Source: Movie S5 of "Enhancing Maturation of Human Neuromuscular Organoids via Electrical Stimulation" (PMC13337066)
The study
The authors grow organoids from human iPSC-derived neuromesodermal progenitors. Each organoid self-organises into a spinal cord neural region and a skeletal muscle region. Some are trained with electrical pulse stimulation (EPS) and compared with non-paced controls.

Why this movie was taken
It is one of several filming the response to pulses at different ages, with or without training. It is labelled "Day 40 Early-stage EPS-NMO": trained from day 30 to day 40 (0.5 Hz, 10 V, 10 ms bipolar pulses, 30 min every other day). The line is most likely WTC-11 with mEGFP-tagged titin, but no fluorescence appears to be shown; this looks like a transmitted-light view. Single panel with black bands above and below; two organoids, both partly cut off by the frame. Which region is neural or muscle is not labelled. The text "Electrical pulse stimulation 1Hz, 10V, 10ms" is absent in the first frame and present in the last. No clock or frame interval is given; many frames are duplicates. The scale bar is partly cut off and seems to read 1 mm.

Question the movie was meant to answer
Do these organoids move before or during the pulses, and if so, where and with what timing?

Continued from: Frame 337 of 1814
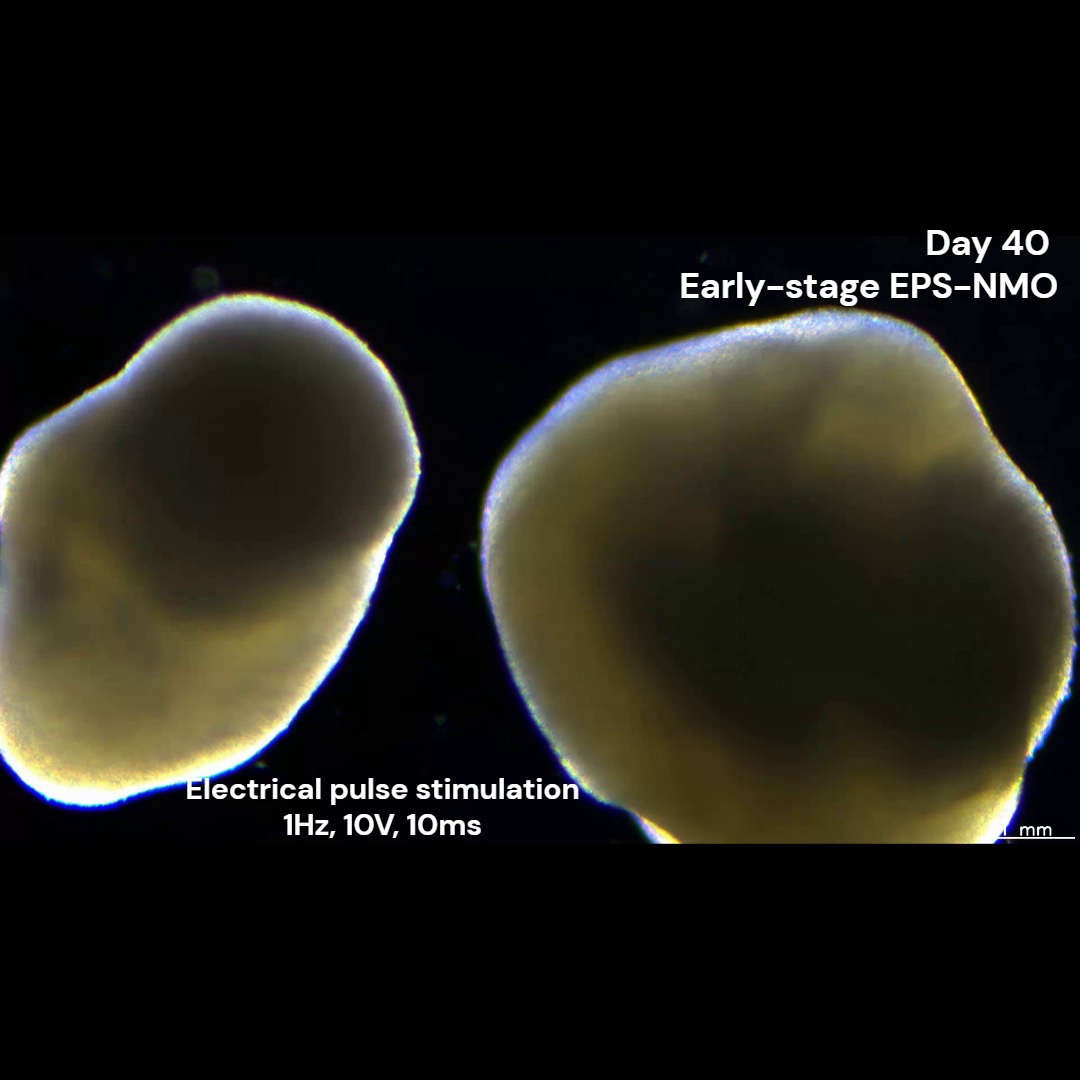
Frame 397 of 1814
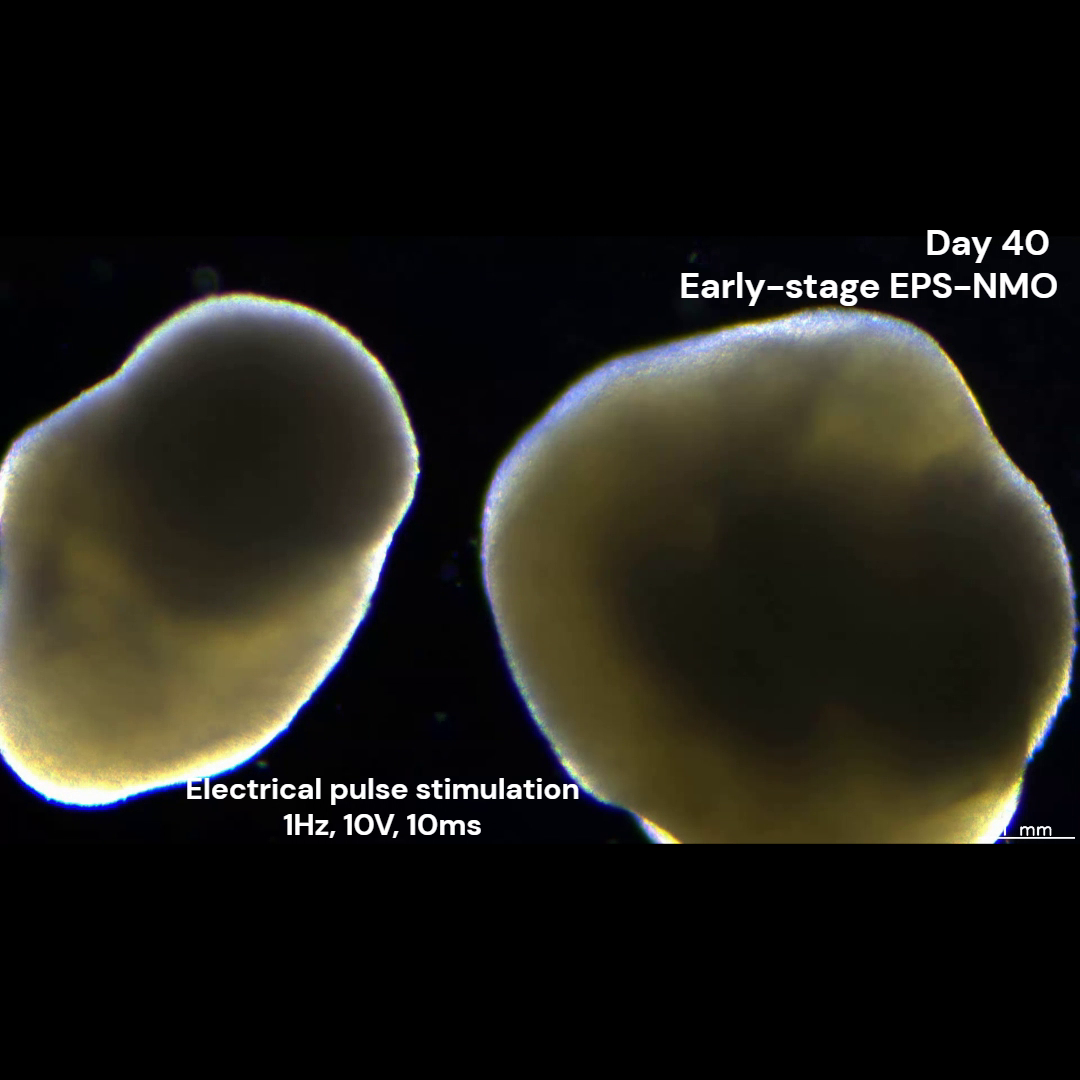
The muscle in both organoids now twitches repeatedly. The smaller organoid's outer neck reaches its deepest pinch, close to 80 µm, then relaxes most of the way; about 30 frames after the first it pinches again nearly as hard, relaxes, and is starting a third pull as the interval ends. The larger organoid's far flank follows the same beat, drawing in about 40 µm, easing and drawing in again. Fast shortening followed by slower release fits calcium flooding the fibres and then being pumped back into the sarcoplasmic reticulum.

The first pulls also shift the smaller organoid as a body. The translucent flank facing the neighbour bulges out by about 50 µm below a sharpened notch and then largely returns, while the dense lobe tilts 30–45 µm away from the neighbour and stays tilted. That slower change is not a single twitch: residual tension, because each pull starts before relaxation is complete, or a loose body rolling to a new rest position could both produce it.

Repetition in two separate organoids makes evoked contraction much more likely than passive settling. A 30-frame beat would be 1 Hz if the movie plays at 30 frames per second, but no clock is shown. Nerve-driven and direct muscle excitation remain indistinguishable.

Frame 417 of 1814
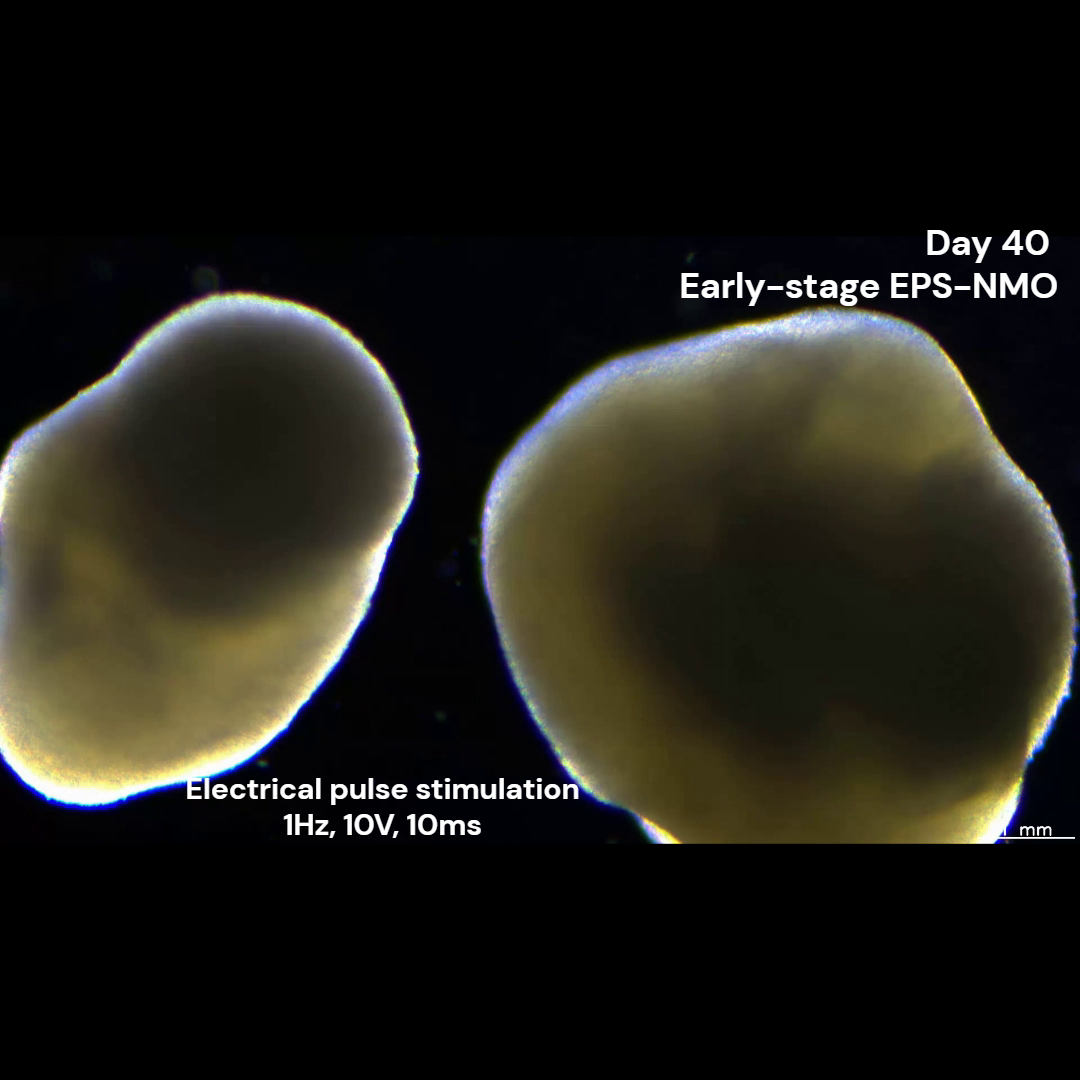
The muscle completes a third twitch here. The smaller organoid's outer neck reaches full pinch early in the stretch, about 32 frames after the previous one, and then relaxes by nearly 40 µm. The larger organoid's far flank draws in by about 15 µm slightly later and begins to ease, so both bodies are still answering the same beat.

This pinch is shallower than the first two, and it begins from a neck that has not fully reopened. Smaller single twitches could mean that the first pulses caught rested fibres with full calcium stores, or that the tissue has rearranged so the same force moves the neck less. The dense lobe moves little, keeping most of its tilt away from the neighbour; that lasting offset fits residual tension or passive settling, on top of which the twitches ride.

Three evenly spaced contractions after a silent baseline are strong evidence for pacing by the pulses, although the pulses themselves are not marked one by one.

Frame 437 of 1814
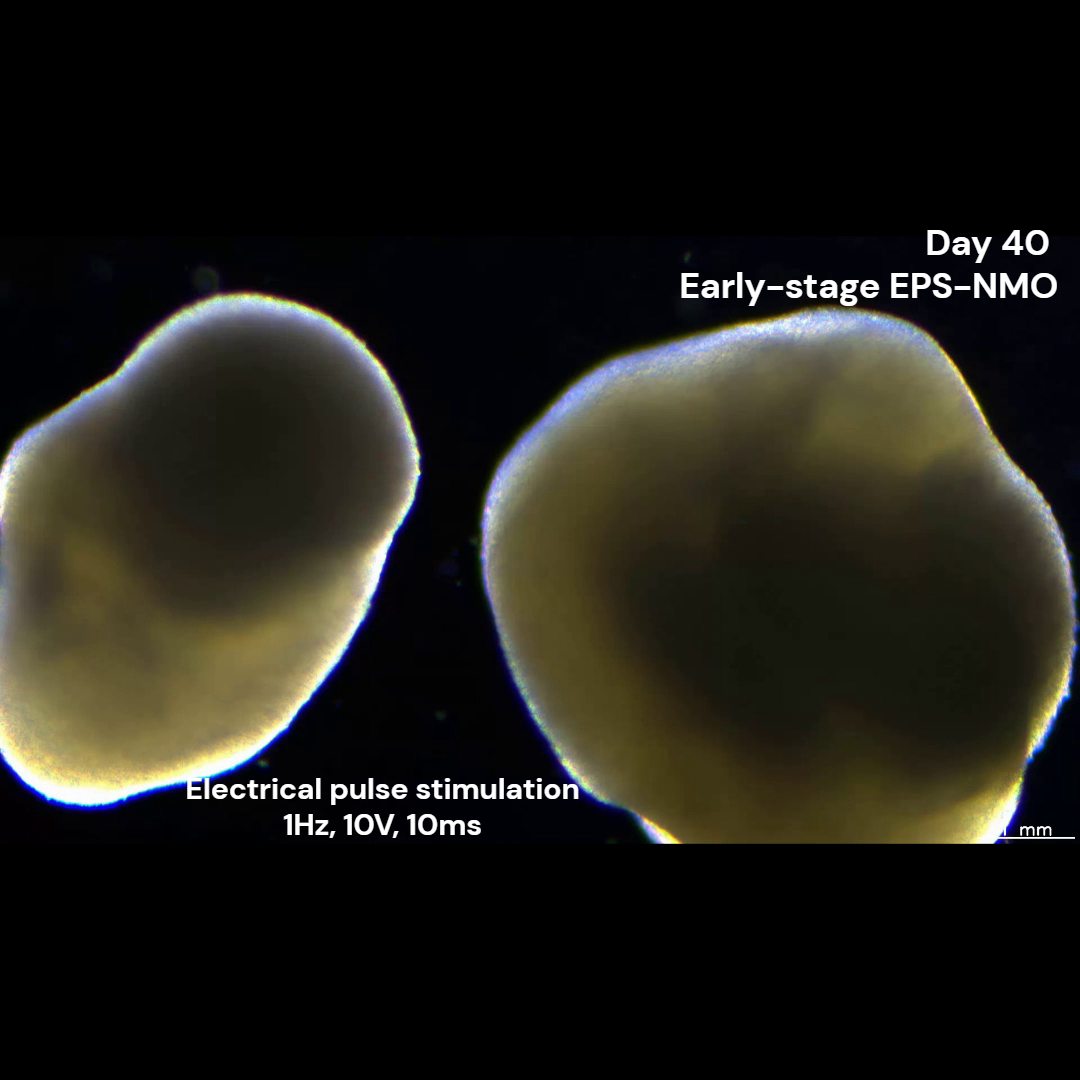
A fourth twitch follows about 28 frames after the third. The smaller organoid's outer neck finishes relaxing, snaps in by about 45 µm within roughly eight frames, and is easing again as the stretch ends; the larger organoid's far flank relaxes and then draws in by several micrometres on the same beat. The contrast between the quick pull and the slower release is typical of a muscle twitch, in which calcium is released at once but must be pumped back.

Meanwhile the smaller organoid's dense lobe eases back toward its neighbour by about 15 µm, undoing part of the tilt left by the first pulls. So two processes overlap: a brief contraction with each beat, and a slower recovery of the body's resting position. The recovery could be residual tension fading, stretched tissue recoiling, or a loosely resting organoid rolling back; it has no clear link to a single twitch, so I would not choose between them.

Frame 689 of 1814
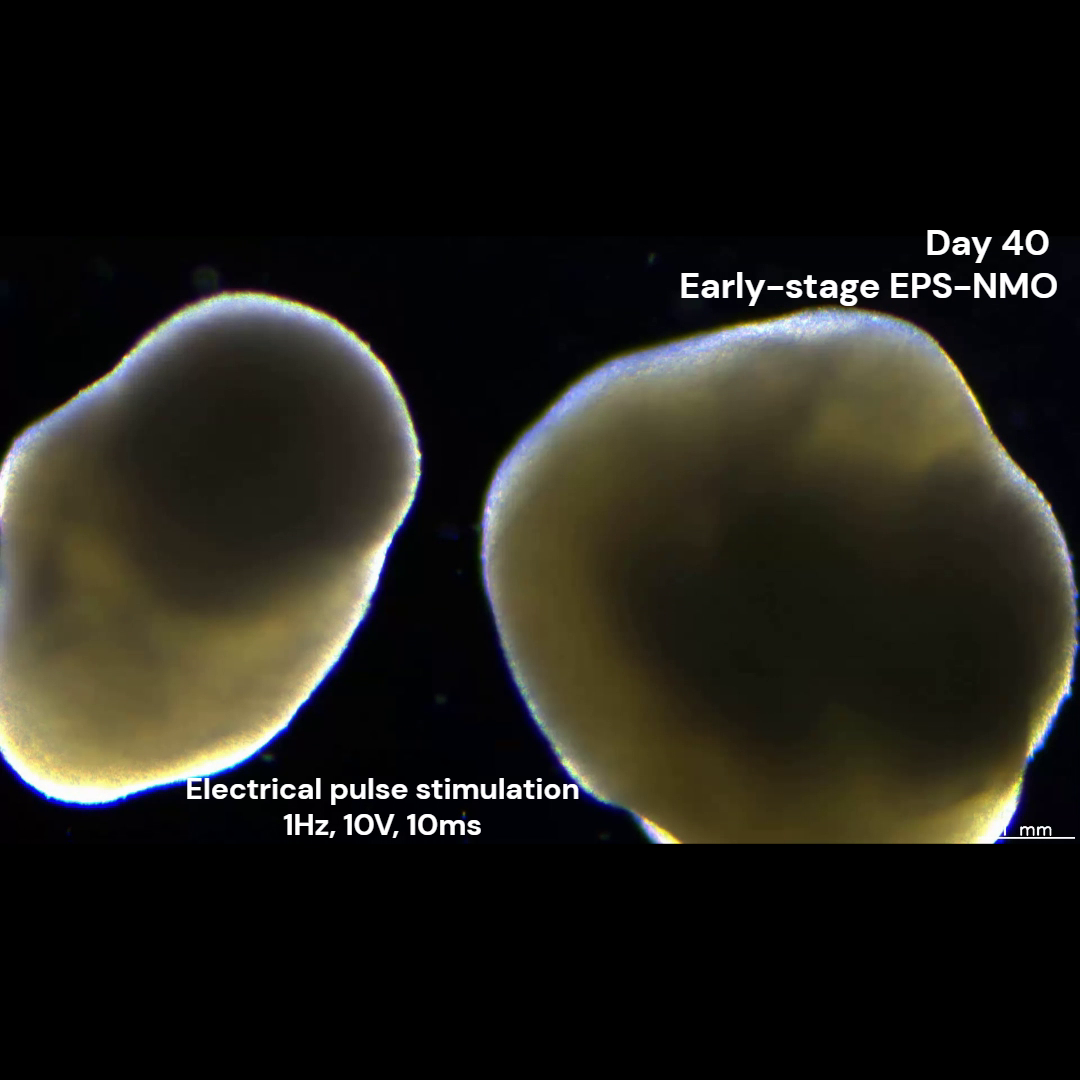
The muscle settles into steady pacing, with eight more twitches at about 30-frame intervals and none skipped. In the smaller organoid the outer neck pinches by about 35 µm each time; the larger organoid's far flank draws in by about 15 µm on the same beat, while its facing margin hardly moves. Responding fibres therefore recover their excitability between pulses, and in both bodies the visible work is local.

Tension does not build up. The smaller organoid's translucent end and dense lobe creep back most of the way toward their pre-pulse positions, and the larger organoid's flank relaxes outward too. The outer neck, however, never quite reopens: between twitches it stays about 15 µm further in than before stimulation. That offset could be incomplete relaxation, because immature fibres clear calcium slowly, or a small lasting rearrangement of the tissue.

The regular repeats in both organoids make an isolated spontaneous movement or passive rolling a poor explanation. They do not show the route: a pulse could fire motor axons, depolarise fibres directly, or both.

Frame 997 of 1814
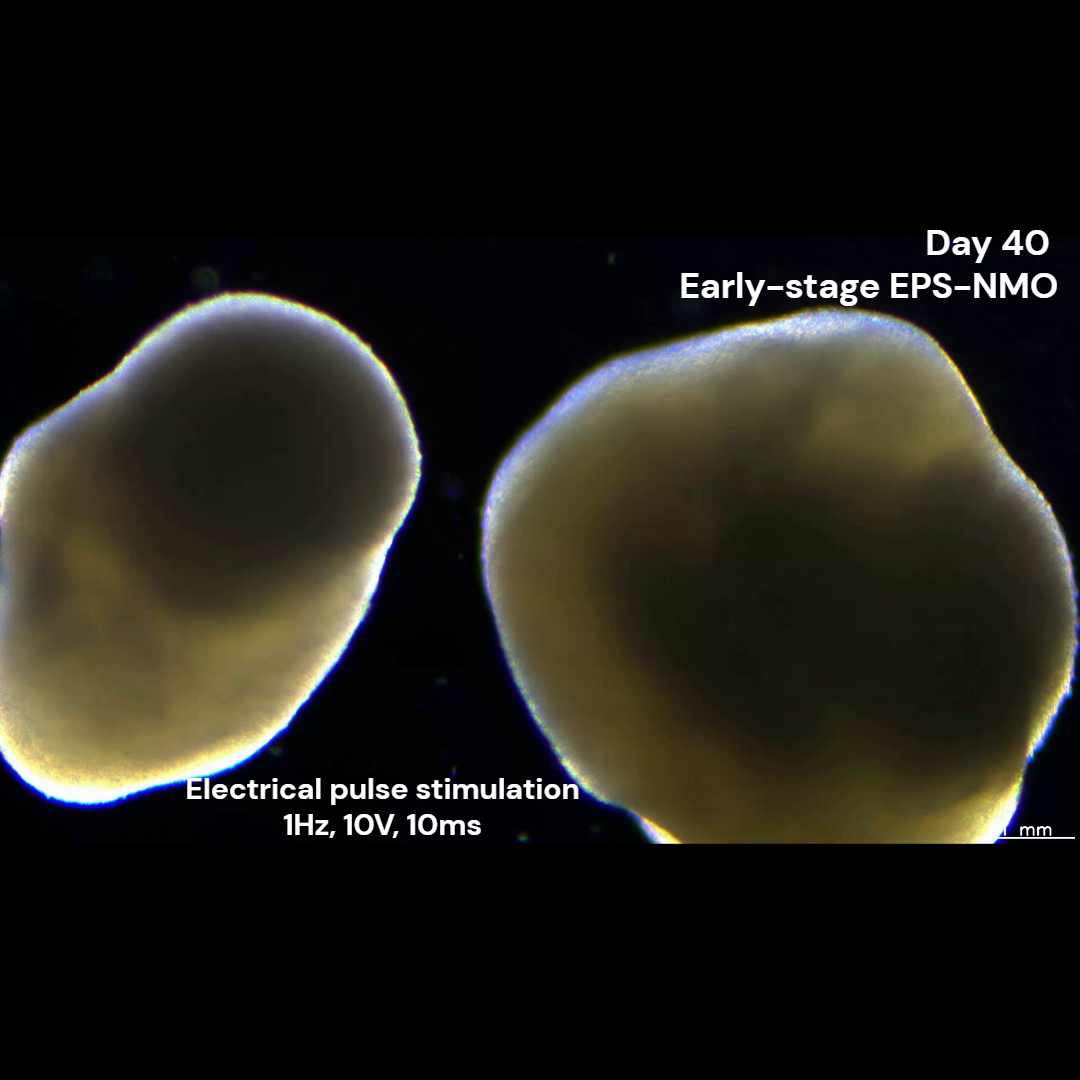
Both organoids go on contracting with the beat, now past the midpoint. The smaller one gives ten more twitches of its outer neck, each about 27 µm, with the lobe's edges moving by only a few micrometres; the larger one's far flank draws in by about 10 µm each time. The twitches are somewhat smaller than before but every beat is answered, so the decline looks like less shortening or less recruitment per pulse, not failure to respond.

One cycle stands out: around frames 800–820 the smaller organoid's neck relaxes only about halfway before the next pull, and the following cycles return to normal. An extra, asynchronous burst of fibres prolonging that contraction could do this, perhaps a spontaneous one riding on the paced rhythm, but a single slow release cannot prove it.

The dense lobe's facing edge is back within about 5 µm of its pre-pulse place, so the early tilt was reversible. The larger organoid's smaller response could come from fibres lying at a less favourable angle to the field, fewer mature fibres, or more tissue to move.

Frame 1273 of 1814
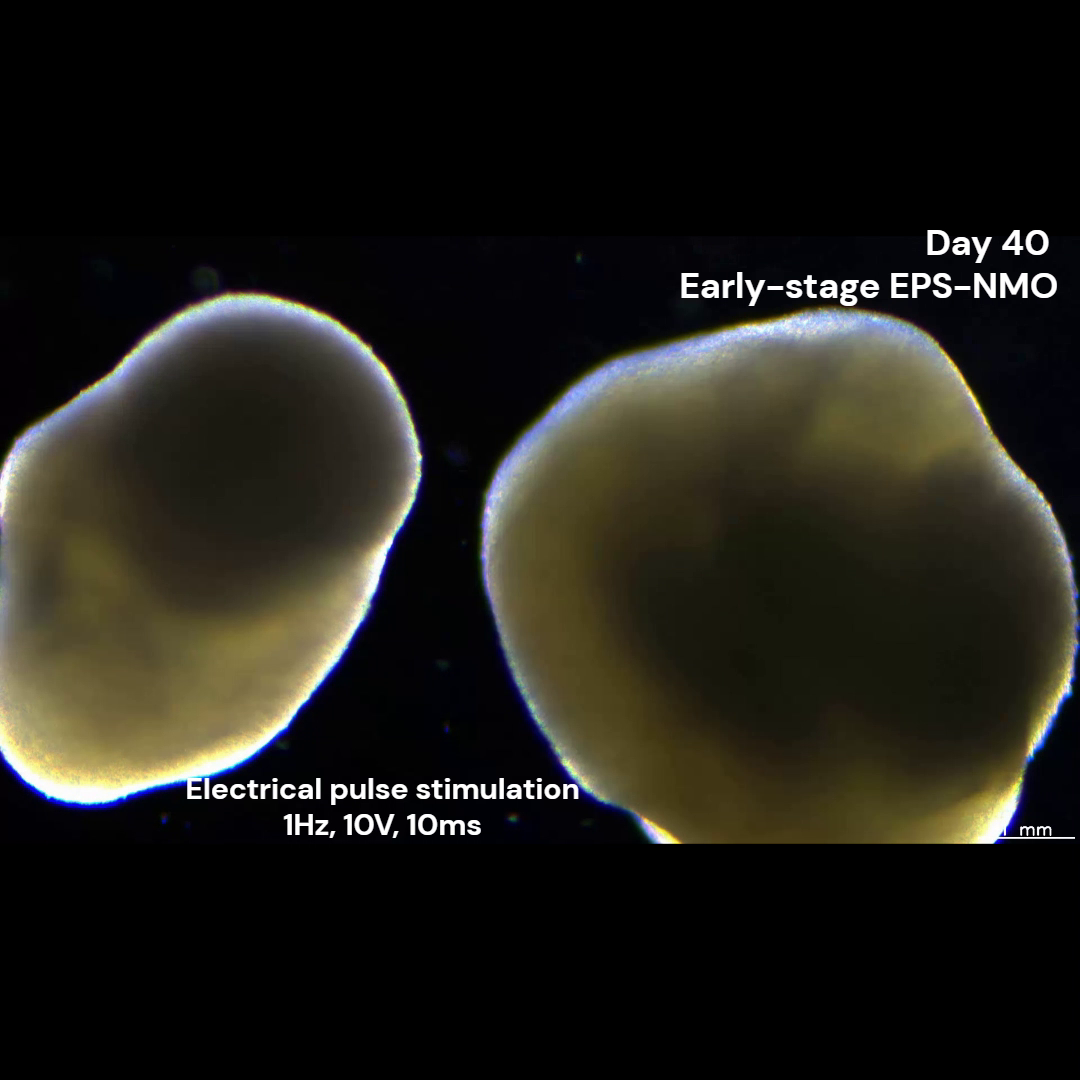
Pacing continues without a missed beat: the smaller organoid's outer neck twitches nine more times by about 27 µm, and the larger organoid's far flank by about 8 µm. The smaller organoid's response has levelled off, which suggests a balance between calcium released at each pulse and calcium recovered before the next. There is no growing response, as potentiation would give, and no sustained contracture.

Each twitch is lopsided in time: the neck pulls in within about four to eight frames and takes around twenty to let go. Slow release is expected of developing skeletal muscle with limited calcium reuptake, though elastic recoil through soft tissue and medium would also slow it. Relaxation nearly finishes within each interval, so a beat of this rate leaves little room for twitches to fuse.

In another human neuromuscular model, an adherent culture, spontaneous contraction began around day 50 (PMC10730704). Here day-40 muscle was quiet on its own but follows pulses, so excitation–contraction coupling can work before visible spontaneous drive. That does not show working junctions, because fibres can be depolarised directly.

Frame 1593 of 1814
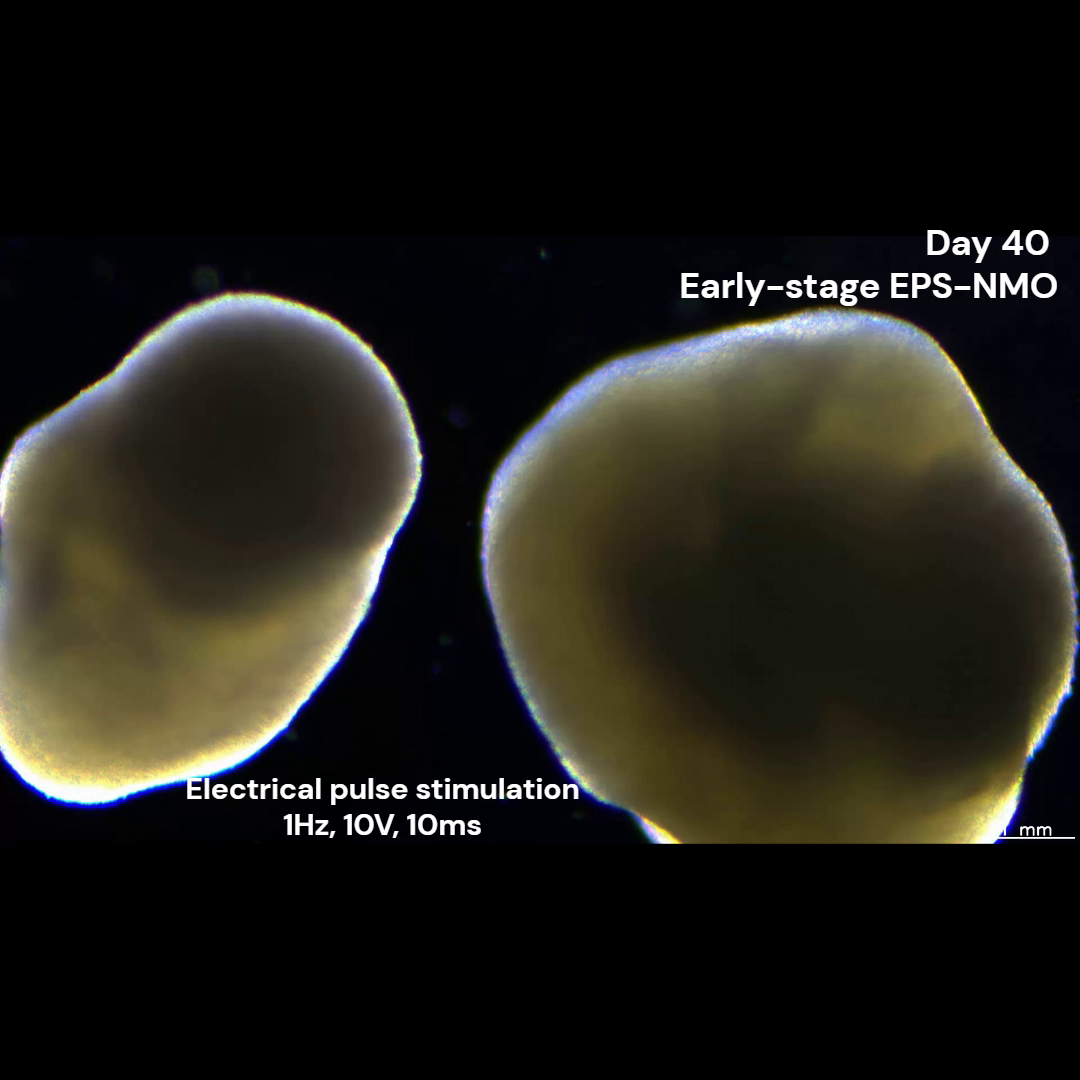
The muscle stays paced in both organoids, with eleven further twitches of the smaller one's outer neck. Each is now about 24 µm, and the larger organoid's far flank moves by only about 6 µm, so the response has shrunk gradually but is never lost. A slow decline with every beat answered suggests mild fatigue, less calcium released per pulse, fewer fibres recruited, or weaker stimulation at the tissue; the outlines cannot separate these.

The beat shortens slightly, from about 30 to 29 frames, and does so in both organoids. Two separate tissues changing tempo together points to a shared clock, the stimulator or the timing of the recording, rather than two independent spontaneous rhythms.

Once again, around frames 1545–1565, the smaller organoid's neck stalls halfway through relaxation before the next pull, then recovers. An added spontaneous contraction is possible, but so is briefly slowed calcium clearance. Training may have influenced any of these properties, but only non-paced controls can show that.

